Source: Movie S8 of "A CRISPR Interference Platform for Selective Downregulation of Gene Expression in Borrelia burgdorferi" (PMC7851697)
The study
The authors build an IPTG-inducible CRISPR interference system for the Lyme disease spirochete Borrelia burgdorferi. They test it on genes for motility and cell shape, including flaB, which encodes flagellin, the major structural component of the flagella that lie in the periplasm.

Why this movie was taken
It is one of a set of movies comparing live cells of control and flaB-targeting strains, with and without IPTG. By its number, this one should show strain CJW_Bb313, which carries dcas9 and a guide RNA against flaB on one shuttle vector, after 2 days in 0.1 mM IPTG. It is a single-panel darkfield movie in liquid medium with inverted contrast, so the cell is dark on a pale background; there is no fluorescent marker. The clock at top right appears to be in seconds (07.800 and 08.200 in the first and last usable frames). The length of the black scale bar is not given in the available text.

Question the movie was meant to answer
What shape does the cell have, and does it move or change shape over time, and if so, how?

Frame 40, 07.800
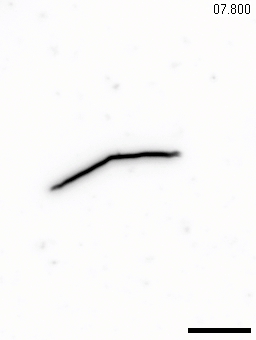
This is a single *Borrelia burgdorferi* cell, a spirochete whose flagella stay inside it. In wild-type cells, from other work, bundles of flagella anchored near each pole wrap around the peptidoglycan-bounded cell cylinder beneath the outer membrane. The flagella and cylinder deform each other into a flat wave, and motors turning the flagella send that wave along the body, so one structure gives both shape and swimming. FlaB is the main filament protein, and flaB mutants are known to be rod-shaped and non-motile [PMC5595309]. Here, if the strain assignment is right, IPTG has induced dCas9, which a guide RNA directs to flaB to block its transcription. Two days should let existing flagellin be diluted by growth, so the movie asks whether shape and motility are lost together.

The cell already lacks the regular wave: it is a long rod of two nearly straight arms meeting at one bend of about 25° at midcell. That fits a cylinder left without enough flagellar filament to bend it. The bend may mark a division site, since *B. burgdorferi* divides at its midcell growth zone [PMC13393453], but no constriction is resolved, and one frame cannot tell a flexible joint from a fixed kink. The fainter tips may simply tilt out of focus. Nor can it show whether the cell swims or flexes.

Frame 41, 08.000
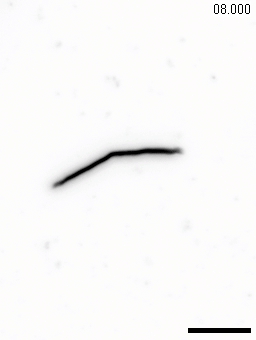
The cell is carried through the medium as a stiff body, and nothing in these 0.2 s looks like swimming. Both poles and the bend shift together by about 3% of the cell's length, obliquely: roughly 2% across the long axis and 1.6% along it, without measurable rotation and with the angle between the arms unchanged. Drift of the liquid or thermal motion probably explains this. Several specks fixed in place show that the field itself did not shift, while loose particles move in mixed directions, so uniform flow is not proven.

In wild-type cells, from other work, waves pass along the body several times a second, so this interval could span a cycle or more. Here the slight curve in the flatter arm stays at the same place along the body, so no wave is seen travelling. That fits a cylinder with too little FlaB filament for its motors to work through, although two frames cannot exclude a pause. The unchanged bend does not decide between a flexible joint and a fixed kink.

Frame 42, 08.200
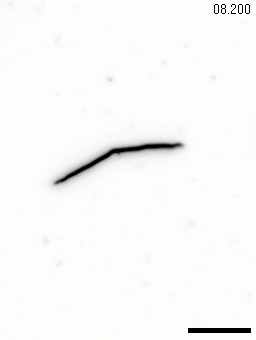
The cell keeps its bent form while it is carried on, again obliquely: about 2% of its length across the long axis and nearly as much along it. The whole body also turns by about 1.4°, so the pole of the flatter arm moves roughly twice as far as the bend and the other pole. The flatter arm appears to swing about 2° relative to its partner, but so small a change cannot be separated from error in locating the arms. It therefore gives no clear evidence for a compliant hinge, and a fixed kink in a stiff cell explains the frame equally well. The sharper poles suggest that the cell's tilt or depth did change, which would also alter the apparent angle.

Thermal buffeting or local flow could cause the turn. The flatter arm's slight curve again keeps its place along the body, so there is still no travelling wave, as expected if FlaB filament is too scarce for the motors to deform the cylinder. The speck beside the bend is not part of the cell: it is in the same place as at 07.800, when it touched the opposite side of the body, so the cell has drifted across a stationary mark.

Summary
In wild-type *Borrelia*, from other work, periplasmic flagella and the cell cylinder bend each other into a flat wave, and the flagellar motors drive that wave along the body. Shape and swimming therefore share one structure. If the strain assignment is right, IPTG-induced dCas9 has blocked flaB transcription, and growth has probably diluted the remaining flagellin.

The cell is already a rod of two nearly straight arms joined by one kink of about 25° at 07.800. By 08.000 it has moved obliquely by about 3% of its length with its form unchanged, as expected for passive carriage. By 08.200 it has moved about as far again in nearly the same direction and turned by about 1.4°. The kink then measures about 24°, a change within measurement error, so flexing is not shown. The slight curve in the flatter arm keeps its place along the body throughout, so no travelling wave appears. This fits a cylinder without enough filament to bend it, but FlaB was not measured.

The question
The movie answers partly. The shape is clear in all three frames: a rod with a single main kink and no regular flat wave, like the rod-shaped, non-motile flaB mutants of other work [PMC5595309]. The cell does move, by about 4% of its length across its axis and 3% along it over 0.4 s. Without any wave, and with no change of form, this looks like drift or thermal motion rather than swimming. Loose particles move in mixed directions, so uniform flow is not proven, and the motion along the axis means slow swimming cannot be excluded from displacement alone. No change of shape is resolved.

Three frames cannot exclude a pause, and fast waves could be missed between frames, although in another movie of the set, also at 0.2 s per frame, a wavy cell visibly changes shape between frames. One cell without its matched control cannot show that flaB repression is the cause.

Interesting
The kink divides the cell into nearly equal arms, and the flatter arm's weak curve, about 5°, lies near its middle, about three-quarters along the cell. In other work, *B. burgdorferi* inserts new peptidoglycan at midcell and later at the quarter positions, with a similar pattern in straight flaB-deleted rods [PMC13393453], so growth zones may be mechanically weak points or places where a bend is built in. Confidence is low. Labelling new peptidoglycan with a fluorescent D-amino acid and mapping bends across many cells would test this.

A speck lies on one side of the body just beyond the kink at 07.800, is hidden by the cell at 08.000, and lies on the opposite side at 08.200. It stays at one place in the field while the cell drifts across it, so it is a stationary particle or mark, not a bleb. Confidence is high.

Whether the kink is a fixed bend or a soft hinge is open. Elsewhere in the same file it stays near 24° for many seconds. At about 16 s it appears to straighten, and it then bends to the other side, as a stiff bent cell rolling over would, though a flexing hinge could look similar. A fixed kink is the simpler guess, with low to moderate confidence. Imaging in three dimensions, including dead cells, would separate rolling from bending.

